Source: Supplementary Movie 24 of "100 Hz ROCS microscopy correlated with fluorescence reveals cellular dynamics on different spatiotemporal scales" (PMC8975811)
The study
The authors use rotating coherent scattering (ROCS) microscopy, a label-free laser-scattering method with about 160 nm resolution and 10 ms per image, to film fast events in several living cell types.

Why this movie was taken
It belongs to the part on small particles (100 nm glass beads, similar in size to viruses and ultrafine dust) added to cultured J774 mouse macrophages. It is one magnified region with automatic particle tracking overlaid. Gray is scattered light, not fluorescence; both particles and cell structures scatter, so brightness alone does not identify either. Coloured diamonds and lines are presumably detected spots and their tracks (TrackMate is cited as an example); the colour code is not explained, and lines are already drawn in the first frame. The file description says ROI 3, whereas the text cites this movie for ROI 1, so the exact region, bead type (100 nm glass or 120 nm fluorescent polystyrene) and time after bead addition are unsure. Single panel, 100 Hz, 400 frames, printed clock 0.00 to 3.99 s. Scale bar 1 µm.

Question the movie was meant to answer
Can individual particles be followed automatically against the cell background, and how does each one move over these few seconds?

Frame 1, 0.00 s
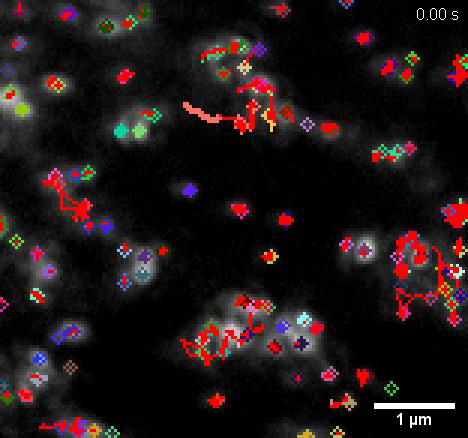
J774 macrophages are phagocytes that sample their surroundings with an actin-supported, receptor-studded membrane. In other work, the macrophage scavenger receptor MARCO binds unopsonised nano-sized particles [PMC7733512], and J774 uptake of 40 nm polystyrene falls when actin polymerisation or clathrin-coated pits are blocked, implicating macropinocytosis or phagocytosis plus clathrin-mediated endocytosis [PMC4222452]. Before uptake, a bead can diffuse in the medium, touch and leave, or stay tethered to membrane that itself fluctuates. The movie tests which behaviour each particle shows over four seconds.

A free 100 nm bead in water should wander roughly 0.4 µm in a single 10 ms frame. Many isolated scatterers instead carry tracks packed into about 0.2 µm, so if they are beads, they are probably held at the cell surface, inside the cell, or stuck to the coverslip. Others crowd into patches up to about a micrometre or more across, where beads could be gathering on membrane folds or in vesicles, but the cell's own structures scatter too. The longer tracks, one reaching about 0.8 µm, lie mostly in or beside these patches; they may record real excursions, or the tracker hopping between neighbours. Because the lines are already drawn at time zero, they probably carry history from before this clip, and this frame alone shows no motion or uptake.

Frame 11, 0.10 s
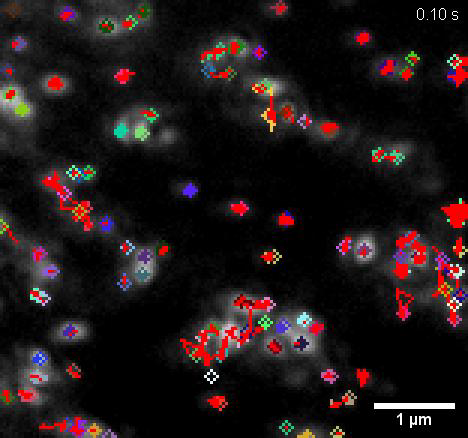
Most scatterers stay confined over this tenth of a second: the isolated spots shift by no more than their own width, although free 100 nm beads would typically spread more than a micrometre in that time. If these are beads, they are therefore held, whether by membrane, inside the cell or on the coverslip; confinement alone cannot say which. In another recording of this macrophage experiment, spots in apparently cell-free areas are just as still as those over cells.

The upper patch is less steady. Its light redistributes and several detections drop out, which could mean particles shifting or leaving the focal plane, fluctuating membrane or cortex, or changing interference between close neighbours. Beside the small trio, a compact untracked scatterer appears at 0.10 s where almost nothing was visible 10 ms earlier, fast enough for a bead diffusing in, though one frame cannot show whether it binds.

The long excursion line vanishes with its detection, and no spot visibly travels along its far arm. The lines thus seem to show each track's past only while that track is active, so this excursion was drawn from before the clip and cannot be checked here.

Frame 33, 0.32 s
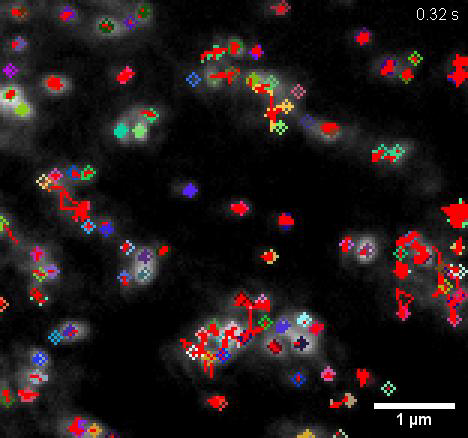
The scatterer beside the small trio did not bind there. It is compact only at 0.10 s; at 0.11 s it is dimmer and about 0.15 µm away, by 0.12 s only haze remains, and it has gone by about 0.14 s, while the trio holds its place. A step of that size within 10 ms, followed by loss, is what a freely diffusing bead near the surface would show, although defocus could add to the fading. The tracker never marked it.

The isolated scatterers remain confined. A free 100 nm bead would typically wander about 2 µm in this interval, so continued jitter within a spot's width strengthens the case for attachment or containment, with the coverslip still a possible anchor. A fourth detection beside the trio's upper member, seen at 0.01 to 0.04 s, recurs from 0.25 to 0.27 s, perhaps a close pair only intermittently resolved.

In the upper patch, diffuse light around the spots keeps rearranging, which fits fluctuating membrane or particles moving in depth. One track there steps sideways about 0.2 µm, onto nearly the position where a neighbour's detection has just ended, and then stays. This could be a real hop between neighbouring sites, but the tracker may simply have swapped identities, so crowded tracks are weaker evidence of motion than isolated ones.

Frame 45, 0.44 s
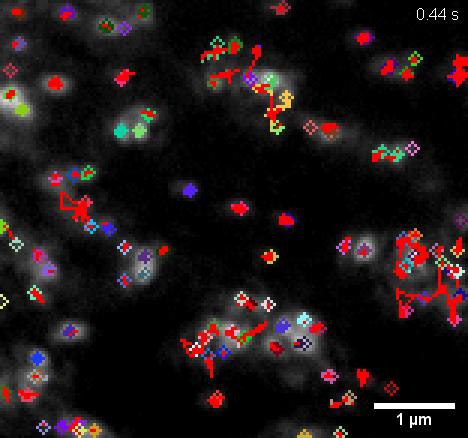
Anchored scatterers can drop out without departing. Two faint isolated detections, near the lower and upper edges, lapse after 0.36 s and return by 0.44 s within about 50 nm of their old positions. If they are beads, they probably stayed tethered while their scattering dipped below the detection threshold, perhaps by tilting in depth with fluctuating membrane. Loss of a marker alone is therefore weak evidence of release. The brighter isolated scatterers remain confined.

In the upper patch, a track that had stayed compact jumps about 0.35 µm by 0.38 s, to nearly where a neighbour had been detected, and stays. In the right-hand cluster, a line about 0.5 µm long appears by 0.40 s as a neighbouring detection drops out, with no bright spot visibly making the crossing. A bead could diffuse that far in such times, but both steps fit tracker relinking better than transport. At the right edge, a long-confined track ends by 0.44 s and a faint new detection appears beside it, so detachment cannot be concluded.

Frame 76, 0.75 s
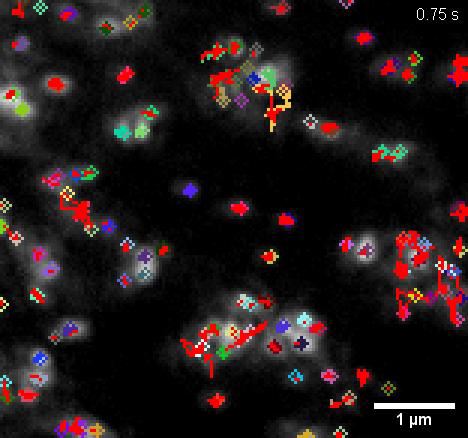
Most of the isolated scatterers stay confined through another 0.3 s, so any beads among them still behave as bound or enclosed. At the right edge, a compact track again occupies the site where one ended at 0.44 s, which argues against detachment there.

Faint sites come and go in place. One near the lower right is undetected from 0.54 to 0.65 s, then returns by 0.70 s about 40 nm away, probably the same tethered scatterer dimming and recovering. Below the lower cluster, a site marked until 0.42 s is marked again from 0.53 s and holds; its round light never left, so this is one persistent scatterer missed by the tracker for about 0.1 s, not a new arrival.

Beside the trio, a fourth detection lasts from about 0.49 to 0.70 s. Because one was detected at the same place at 0.25 to 0.27 s, an elongated scatterer or close pair that only sometimes resolves into two is more likely than fresh binding.

In the upper patch, the jumping track ends by 0.70 s while a new one starts almost at its last position, further evidence of identity swapping.

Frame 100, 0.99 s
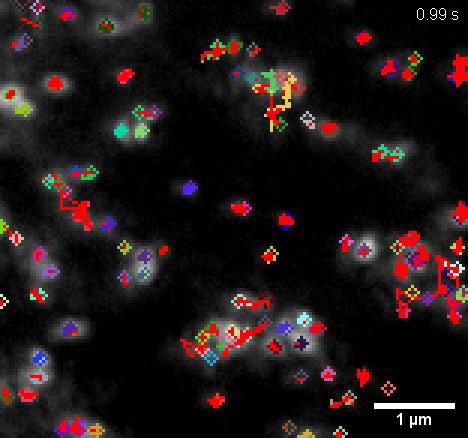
The upper patch reorganises while the isolated scatterers stay confined. On its left side, the wandering track ends between 0.75 and 0.79 s, and the few detections that persist or appear there are gone by 0.99 s as the local light dims. Its right side gains detections by 0.95 to 0.99 s. In other recordings of J774 cells, similar fluctuating light was attributed to reorganisation of the actin cortex [PMC4964612]; cortex or membrane moving through focus would explain this better than beads crossing the patch, since no spot is seen travelling.

In the dark central area, a bright untracked scatterer appears at 0.82 s about 0.3 µm from an isolated one, lies against it at 0.83 s, and is gone by 0.84 s. This fits a free bead brushing past without binding. Faint moving haze nearby until about 0.91 s may be the same or another particle. A second isolated scatterer gains a close neighbouring detection at 0.76 to 0.80 s without such a visible arrival, perhaps a pair barely resolved. At the left, a marker holds exactly still until 0.83 s although light was visible under it only at its start, so a steady marker is not by itself evidence of a held bead.

The trio's upper member splits again by 0.99 s, favouring one elongated scatterer or a close pair. The site below the lower cluster lapses and returns by 0.87 s within about 70 nm, consistent with a persistent anchored structure.

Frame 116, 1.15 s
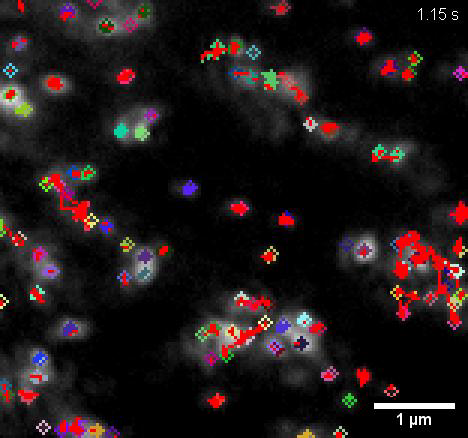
The isolated scatterers remain confined, and several sites outlast the tracks assigned to them. Near the upper right edge, a long-confined track gives way by 1.15 s to a new detection at almost the same place. Beside the bright scatterer in the right half, another is replaced by 1.12 s within about 50 nm, and the same happens near the scale bar by 1.04 s. If these are beads, tethered ones flickering through the detection threshold or being relinked explains this better than release followed by new binding.

A different behaviour appears below the lower left pair. From 1.06 to 1.09 s a faint unmarked spot shifts by about 0.1 to 0.2 µm per 10 ms, then fades. It may be a bead diffusing close to the cell and passing out of focus without binding.

In the upper patch, the wandering track of about 0.6 µm ends between 1.07 and 1.08 s. Diffuse light remains where it was drawn, with no bright spot seen departing, so it may have followed fluctuating membrane or neighbouring spots rather than one mobile bead.

The trio's upper split is gone by 1.02 s, again fitting a barely resolved pair. The site below the lower cluster loses its marker by 1.15 s, but its light persists.

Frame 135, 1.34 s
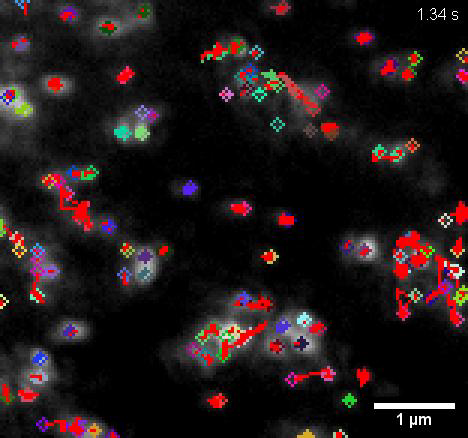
One scatterer on the right side of the upper patch may really be moving. Its track advances about 0.2 µm along the patch, in small uneven steps with slight backtracking, and the diffuse light shifts the same way. At roughly 1 µm/s this is faster than typical actin flow; motor transport could reach it, but a short, soft-tethered wander or a membrane fold rippling through focus is at least as likely.

The abrupt new lines look different. Below the lower cluster, a track leaps about 0.45 µm by 1.21 s onto the site whose light had persisted unmarked, while its old site is still detected. Near the lower left corner, a new line likewise joins two sites already occupied. Both fit relinking between anchored scatterers, not transport.

Most of the isolated scatterers remain confined. The trio's upper member splits again at 1.21 and 1.34 s, and the site below the upper patch lapses at 1.24 s and returns by 1.28 s within about 100 nm, consistent with continued tethering.

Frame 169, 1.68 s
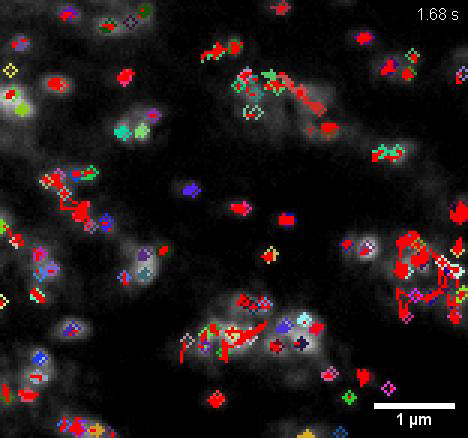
The moving scatterer on the right side of the upper patch has stalled. At about 1 µm/s it would have gone another 0.3 µm, but it only jitters within about 0.1 µm while the light around it brightens and dims. That weakens steady motor transport and favours a soft-tethered wander or a shifting membrane fold. On the patch's left side, several detections vanish by 1.45 s and others appear by 1.62 s as diffuse light rearranges, probably membrane moving through focus.

Between this patch and the isolated scatterer at the upper right, an untracked spot behaves quite differently: it moves about 0.35 µm between 1.59 and 1.60 s, wanders another 0.1 to 0.2 µm per frame, and fades by 1.63 s. That speed fits a free bead passing the surface without binding.

Near the lower left pair, a marker sits at exactly one place from 1.55 to 1.60 s and is gone by 1.61 s, with hardly any light around it, so it gives little evidence of a tethered bead.

Below the lower cluster, the 0.45 µm line disappears by 1.68 s while its right-hand site stays detected, again fitting relinking. The isolated scatterers remain confined, and the trio's upper member is single again from 1.45 s.

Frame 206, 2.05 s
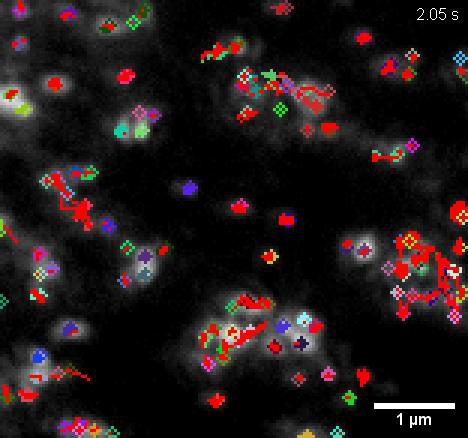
Near the lower left pair, a track appears to approach the cell, but the light does not support a travelling particle. Its marker is fixed in the dark area from 1.93 to 1.97 s with little scattering around it, and shifts only about 50 nm by 1.99 s. A separate detection appears on haze closer to the pair at 2.00 to 2.01 s; at 2.02 s that detection is gone and the first track sits in its place, more than 0.2 µm away after a single 10 ms step. Relinking to the neighbouring site explains this most simply. A free bead could also cover the distance, but it would not first have held still. An earlier track from the same dark area likewise jumps to the bottom-left cluster by 1.80 s and has ended by 1.93 s.

At the lower cluster's left edge, a detection swings about 0.2 µm down and back by 1.80 s and is gone by 1.86 s. Diffuse light reshapes there, so flexing membrane or a bead on a soft tether is likely. A new detection just below holds from 1.86 s.

The isolated scatterers remain confined. A detection beside the left-hand bright pair lapses and returns in place by 1.99 s, suggesting a persistent site.

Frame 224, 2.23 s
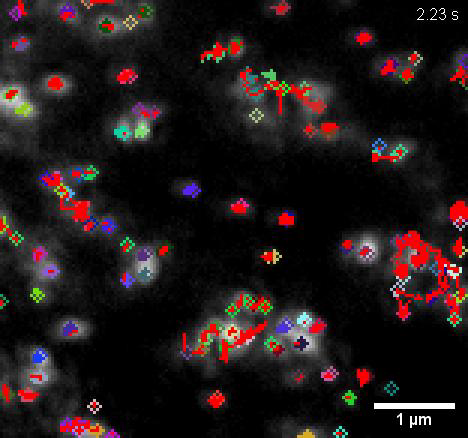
The track that jumped toward the lower left pair now wanders there, then is lost. It moves back and forth over about 0.25 µm on hazy light until 2.20 s and has ended by 2.23 s. A free 100 nm bead would typically spread about 1.5 µm in that time, so a loosely tethered or hindered bead would fit, and so would fluctuating membrane beneath the marker. Release, movement in depth and dimming all remain possible, and uptake is not shown.

Below it, a new marker appears in the dark area by 2.14 s and holds within one or two tens of nanometres to 2.23 s, but almost no light surrounds it. It is therefore weak evidence of a held bead, and may mark a faint site or a position the tracker has kept. Near the scale bar, a dim scatterer detected at 2.11 to 2.14 s recurs in place at 2.23 s, favouring a persistent site.

Outside the lower cluster's left edge, a detection steps about 0.2 µm at 2.22 s, in a single frame, toward a place where another detection had just appeared as diffuse light spread there, so relinking fits at least as well as a moving bead or membrane. The upper patch's abrupt 0.3 µm line looks like relinking. The other isolated scatterers stay confined.

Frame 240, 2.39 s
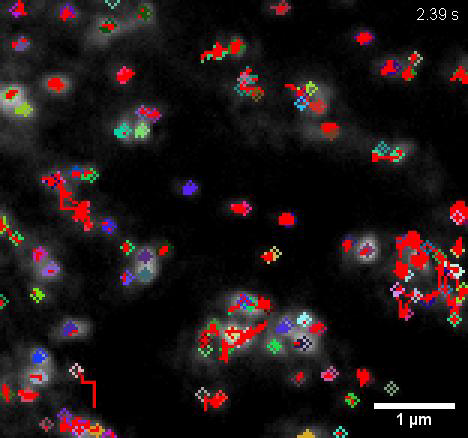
The apparent traveller near the lower left pair continues to look more like relinking than motion. The marker that held still in the dark stays put to 2.27 s, while a second detection appears at 2.26 s about 0.3 µm closer to the pair. By 2.28 s the first is gone and its track sits at that second site, where it holds until 2.34 s. By 2.39 s it has stepped about 0.2 µm further toward the pair, near another detection seen at 2.36 s. Loosely held beads could do this, but faint sites flickering through threshold and swapping labels would look the same.

At the lower cluster's left edge, the mobile track moves about 0.25 µm beneath the cluster by 2.31 s, lingers, and is gone by 2.39 s, with no evidence of uptake. Beside the isolated scatterer below, a detection appears by 2.36 s and shifts about 0.2 µm by 2.39 s, perhaps a brief visitor.

The upper patch's long links end by 2.31 s as its left-hand light dims, probably membrane leaving focus. Most isolated scatterers remain confined, and the dim site near the scale bar returns in place.

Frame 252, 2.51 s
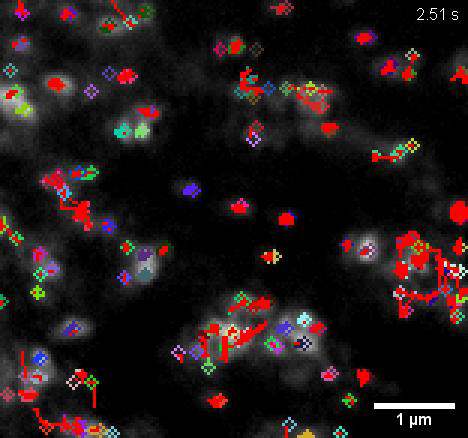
An apparent arrival at the upper left is probably a relabelled site rather than a captured bead. A track first marked at the edge of the view jumps about 0.35 µm in one frame at 2.41 s to a place between two brighter scatterers, and stays there to 2.51 s. No spot is seen crossing, faint light already joined the two scatterers, and a detection had been marked at that same place at 2.33 to 2.34 s. A free bead could cover the distance within 10 to 20 ms and then bind, but relinking onto the existing site needs no new particle.

Outside the lower cluster's left edge, a detection appears by 2.43 s and holds within about 50 nm, again a possible tether or membrane entering focus. The visitor beside the isolated scatterer below the cluster is gone by 2.43 s, a stay under 80 ms.

Near the lower left pair, the former traveller lingers within about 0.15 µm, and a second detection joins it by 2.51 s, so hindered beads or flickering sites both still fit. In the bottom-left corner, new links appear as hazy light rises, probably membrane shifting. Most isolated scatterers remain confined.

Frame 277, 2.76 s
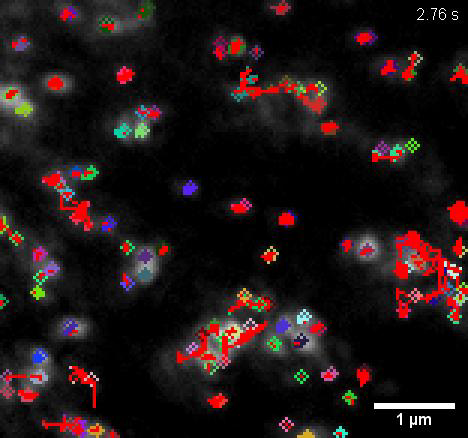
A scatterer genuinely moves at the upper left, but it does not bind. Bright haze beside two isolated scatterers at 2.53 to 2.54 s moves toward the left-hand one, becoming a bright spot next to it at 2.59 s, and is gone by 2.64 s; the markers hop about over it. This could be a bead hindered near the surface and leaving, or membrane passing through focus. The site between the two brighter scatterers above loses its marker by 2.56 s while its faint light stays, so nothing there need have left.

In the dark area along the lower edge, a larger, blurred and unmarked scatterer flashes up at 2.58 s, is brightest at 2.59 s, shifts by roughly 0.2 µm as it fades, and is gone by about 2.63 s, probably a free particle passing out of focus.

Below the upper patch, diffuse light rises around 2.64 s as a tracked site shifts about 0.15 µm toward the patch, then is lost by 2.72 s, probably as membrane flexes. The long line spanning the patch by 2.76 s probably reflects relinking.

Near the lower left pair, the traveller returns about 0.25 µm to a previously occupied site, so hindered motion and flickering sites remain indistinguishable. Most isolated scatterers stay confined, and the trio's upper member splits again.

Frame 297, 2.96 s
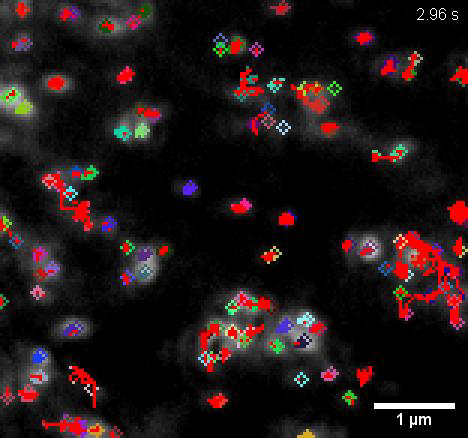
The lower cluster's left margin reshapes. Haze extends there at 2.76 s, and a detection at its outer edge, present by 2.79 s, is gone by 2.86 s. By 2.96 s the haze has retreated and the tracks reaching into it have ended. No spot leaves, so membrane withdrawing or dropping out of focus explains this better than beads detaching together.

Below the upper patch, a scatterer detected from 2.79 s moves back and forth over about 0.25 µm through diffuse light, joined by two more detections by 2.96 s. A soft-tethered bead or rippling membrane would fit; free diffusion would typically carry a bead beyond 1 µm. The line spanning the patch has broken by 2.93 s while sites at both ends stay detected, again fitting relinking.

Below and right of the lower cluster, a site loses its marker at 2.83 s and regains one within about 50 nm by 2.89 s, probably flickering in place. The lower left traveller now shifts only about 0.1 µm, and most isolated scatterers remain confined.

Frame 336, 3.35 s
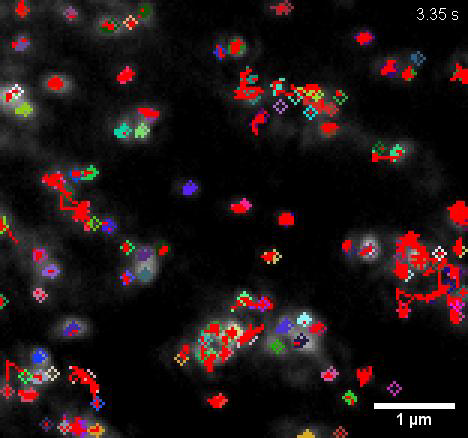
Several apparently mobile scatterers now look more like fixed sites detected intermittently. Below the upper patch, the detection that moved back and forth until 2.96 s settles: from 3.02 s to 3.35 s it recurs within about 50 nm of one position, so its earlier wandering was either brief or produced by shifting haze. A neighbour nearly 0.2 µm away is also detected repeatedly in place between 3.06 and 3.31 s. By 3.34 s another detection appears nearer the patch while the settled one stays, so it is not the same scatterer moving. At the upper right and in the bottom-left corner, long links disappear and new detections mark their former ends by 3.35 s, again fitting anchored scatterers.

The lower left traveller steps about 0.2 µm outward at 3.16 s and is back by 3.22 s; a flexible tether or switching between two sites would both fit.

Haze returns at the lower cluster's left margin around 3.16 s, supporting reversible membrane movement or defocus there. A detection at its outer edge, from 3.28 s, shifts only about 0.1 µm. Most isolated scatterers stay confined, and no uptake is evident.

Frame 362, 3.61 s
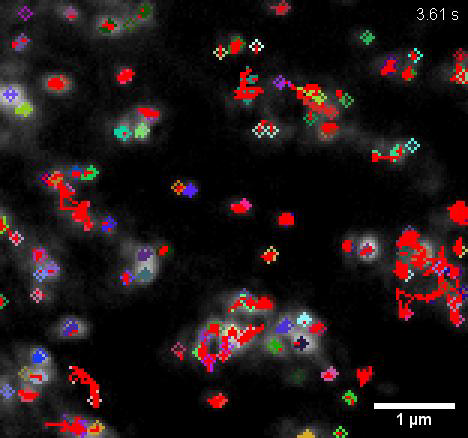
Flickering at fixed sites dominates this interval, with one clear exception. Near the scale bar, unmarked haze appears at 3.45 s in a dark area, and at 3.46 s there is instead a compact spot about 0.45 µm away; by 3.47 s both are gone. If these are one particle, that step is what a free 100 nm bead should make in 10 ms, so it probably passed the focal plane without binding. A nearby marker at the known dim site stays put afterwards and does not follow it. That dim site recurs in place at 3.48 to 3.52 s.

The upper-right isolated scatterer has its track replaced at 3.58 s by a new one within about 50 nm, so it was relabelled in place rather than released.

The central isolated scatterer gains a neighbour about 0.15 µm away by 3.48 s, and it holds to 3.61 s. A free bead would typically spread about 1.5 µm in that time, so a tether is possible, but a pair becoming resolved would look the same.

Below the upper patch, a long-confined track ends by 3.57 s as haze rearranges, and detections continue about 0.1 µm away, probably on shifting membrane. The lower left traveller now ends where another detection sat at 3.35 s, again suggesting an identity swap. Most isolated scatterers remain confined.

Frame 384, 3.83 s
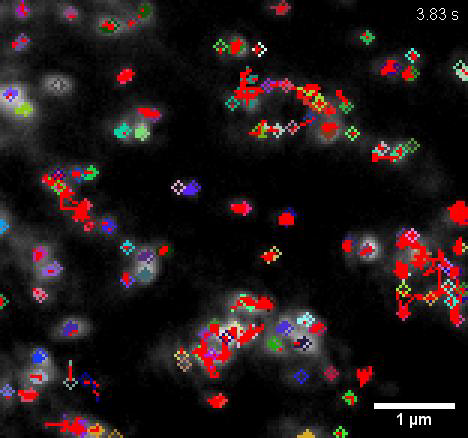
The clearest result in this interval is that a track can end while its scatterer stays put. The bright scatterer at the upper left loses its long-confined track between 3.79 and 3.83 s, yet its light remains and a new detection sits on it. If this is a bead, it was relabelled, not released.

The lower left traveller ends by 3.68 s. As haze rises, detections reappear near its former lower end by 3.72 s and its upper end by 3.79 s, each shifting roughly 0.2 µm by 3.83 s. Flexing membrane or tethered beads could do this, but two revisited sites further weaken the single-traveller reading.

At the lower cluster's left margin, the mobile detection swings about 0.25 µm, is lost by 3.79 s, and haze with two detections replaces it, again fitting shifting membrane. Beside the left bright pair, a detection on pre-existing haze holds within 50 nm from 3.65 s, probably a persistent site. The upper patch's new link fits relinking. Most isolated scatterers stay confined.

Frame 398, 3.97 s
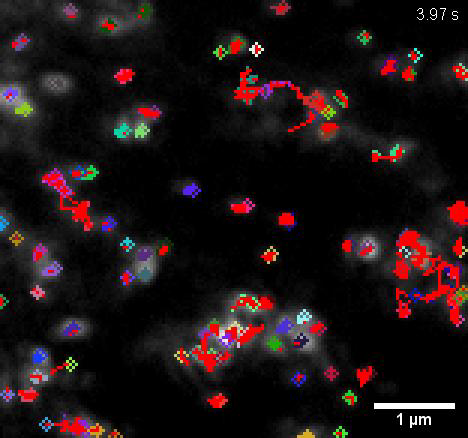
Most isolated scatterers end the recording where they began, so if they are beads, they are probably held by membrane, enclosed, or stuck to the coverslip. A free 100 nm bead would typically spread several micrometres in four seconds.

Fluctuating membrane still dominates the crowded areas. The upper patch loses its lower-left detections by 3.97 s while faint light remains, favouring dimming or defocus over joint release. Haze again reaches past the lower cluster's left margin.

The central scatterer's neighbour, last seen at about 3.61 s, is redetected in place around 3.83 to 3.85 s and lost again by 3.87 s. Recurrence at one position favours a close pair or elongated scatterer that only sometimes resolves over a bead binding and detaching. Beside the lower left pair, a detection sits from 3.88 to 3.92 s, then steps about 0.25 µm outward by 3.95 s to a formerly occupied site, consistent with a loose tether or relinking. A link between two upper-left scatterers lasts under about 70 ms, probably another tracker error.

Automatic tracking thus follows isolated scatterers well, but crowded tracks remain ambiguous. No uptake or sustained transport is evident.

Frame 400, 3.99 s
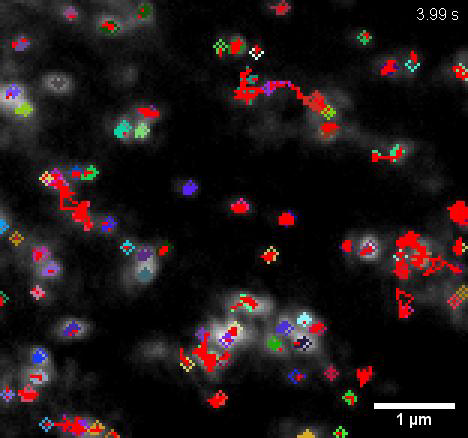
Most isolated scatterers stay confined through the last 20 ms, which still fits beads held by membrane, enclosed, or on the coverslip. One is less certain: the long-confined scatterer above the left-hand trio loses its marker at 3.99 s, leaving only faint light within about 0.1 µm. Dimming or tilting out of focus would explain this, and with no later frame release cannot be excluded.

At the upper right, two neighbouring detections become one at an intermediate position, probably a close pair no longer resolved rather than beads fusing or leaving. The right-hand cluster loses its long links by 3.99 s while haze persists beneath, and the lower cluster loses markers over light that stays bright, so ended tracks there do not mean departure.

Left of the lower cluster, the haze condenses into an untracked spot, either a bead nearing focus or a shifting membrane fold. The recording ends without visible uptake.

